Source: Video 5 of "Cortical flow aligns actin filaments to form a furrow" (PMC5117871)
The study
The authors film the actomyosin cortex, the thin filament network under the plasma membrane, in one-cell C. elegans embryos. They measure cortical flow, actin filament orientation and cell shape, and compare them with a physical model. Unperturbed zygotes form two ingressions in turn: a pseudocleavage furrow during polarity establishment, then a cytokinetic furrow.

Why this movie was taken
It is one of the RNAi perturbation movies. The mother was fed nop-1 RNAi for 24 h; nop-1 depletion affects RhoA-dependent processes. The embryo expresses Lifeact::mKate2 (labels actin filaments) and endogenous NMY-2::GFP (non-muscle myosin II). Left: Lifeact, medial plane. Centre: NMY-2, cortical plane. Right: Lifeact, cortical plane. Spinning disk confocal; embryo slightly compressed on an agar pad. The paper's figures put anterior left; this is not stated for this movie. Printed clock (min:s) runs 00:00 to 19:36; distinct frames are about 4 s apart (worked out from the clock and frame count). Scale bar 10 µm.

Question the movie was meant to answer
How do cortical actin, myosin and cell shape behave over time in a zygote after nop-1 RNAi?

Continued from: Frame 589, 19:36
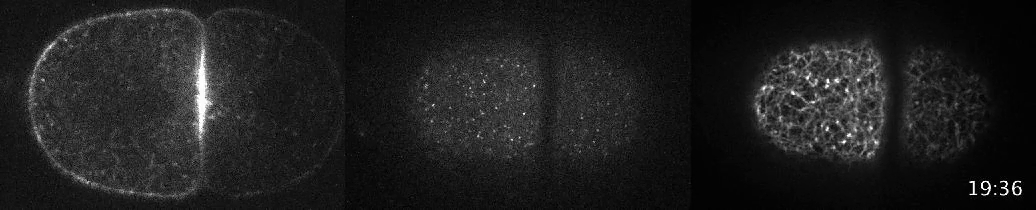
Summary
The zygote's cortex is a crosslinked actin network pulled by NMY-2 and tuned by RhoA. At 00:00 both labels covered the surface evenly, and a body beside the anterior shoulder was probably a polar body. From about 01:30 to 08:30 both labels flowed together toward the anterior, at 4-6 µm/min near the posterior, about half the speed in the paper's unperturbed movie. Posterior actin fell to about a quarter of its anterior level by 06:30; myosin fell more gently, then below half by 09:48. Flow stopped as two Lifeact-poor clearings, probably the pronuclei, joined at 08:12-08:24. A myosin-rich boundary then stayed within about 2 µm, without a furrow. Cortical myosin declined after about 12:30.

From about 14:55 posterior cortex again flowed to the equator, where actin and myosin built up from 15:10-15:26 and turned transverse. Both sides were indented by 16:04, closure slowed after 18:20, and medial actin looked continuous by 19:14-19:16. Probably weak RhoA activation allowed flow and polarity but not pseudocleavage, while CYK-4 supported cytokinesis. RhoA, CYK-4 and membrane sealing were not visible.

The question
The movie answers clearly for shape and flow. Pseudocleavage is absent: the outline stays smooth to 15:36, apart from one transient inward actin point near 12:54. Polarising flow is present but slow, and filaments gain only a slight transverse bias, well under half that of the unperturbed zygote, which does furrow. At cytokinesis convergent flow, strong transverse alignment and ingression appear together. Myosin enrichment alone, at 12:12-13:12, produces neither alignment nor ingression. Slow flow with weak alignment and no furrow fits the idea that flow-driven compression aligns filaments, but does not prove it: rings can assemble with little flow (PMC7546906). Several abrupt changes in NMY-2 brightness, at 00:56, 04:52, 12:16, 14:02 and 19:14, are focus changes. This is one embryo, compared with one unperturbed embryo and without a knockdown measurement. Attenuated flow (PMC9799973) and completed cytokinesis (PMC4552957) in nop-1 mutants support attributing the phenotype to NOP-1.

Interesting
1. Actin polarises earlier and more deeply than myosin (03:00-09:48), although both are carried by the same flow. The cue may lower filament assembly before myosin binding. Confidence is moderate, because focus affects the labels differently. Test: measure both with a membrane marker, alongside PAR-2 and a RhoA sensor, in nop-1 mutants and controls.

2. A myosin-rich boundary persists after flow has stopped (09:48-14:04), and the unperturbed zygote shows a similar one. It may mark a PAR domain border held by local recruitment, independent of strong flow. The boundary is well supported; its cause is a guess. Test: image PAR-6 and PAR-2 with myosin, and shift the border by altering PAR dosage.

3. The equatorial zone forms about 3 µm behind the old myosin band, after myosin has declined everywhere (12:30-15:26). This suggests a new signal rather than reuse of the polarity band. Focus drift complicates the decline, but sharp views agree. Test: image a RhoA sensor and the spindle midzone, and shift the spindle to see which position the zone follows.

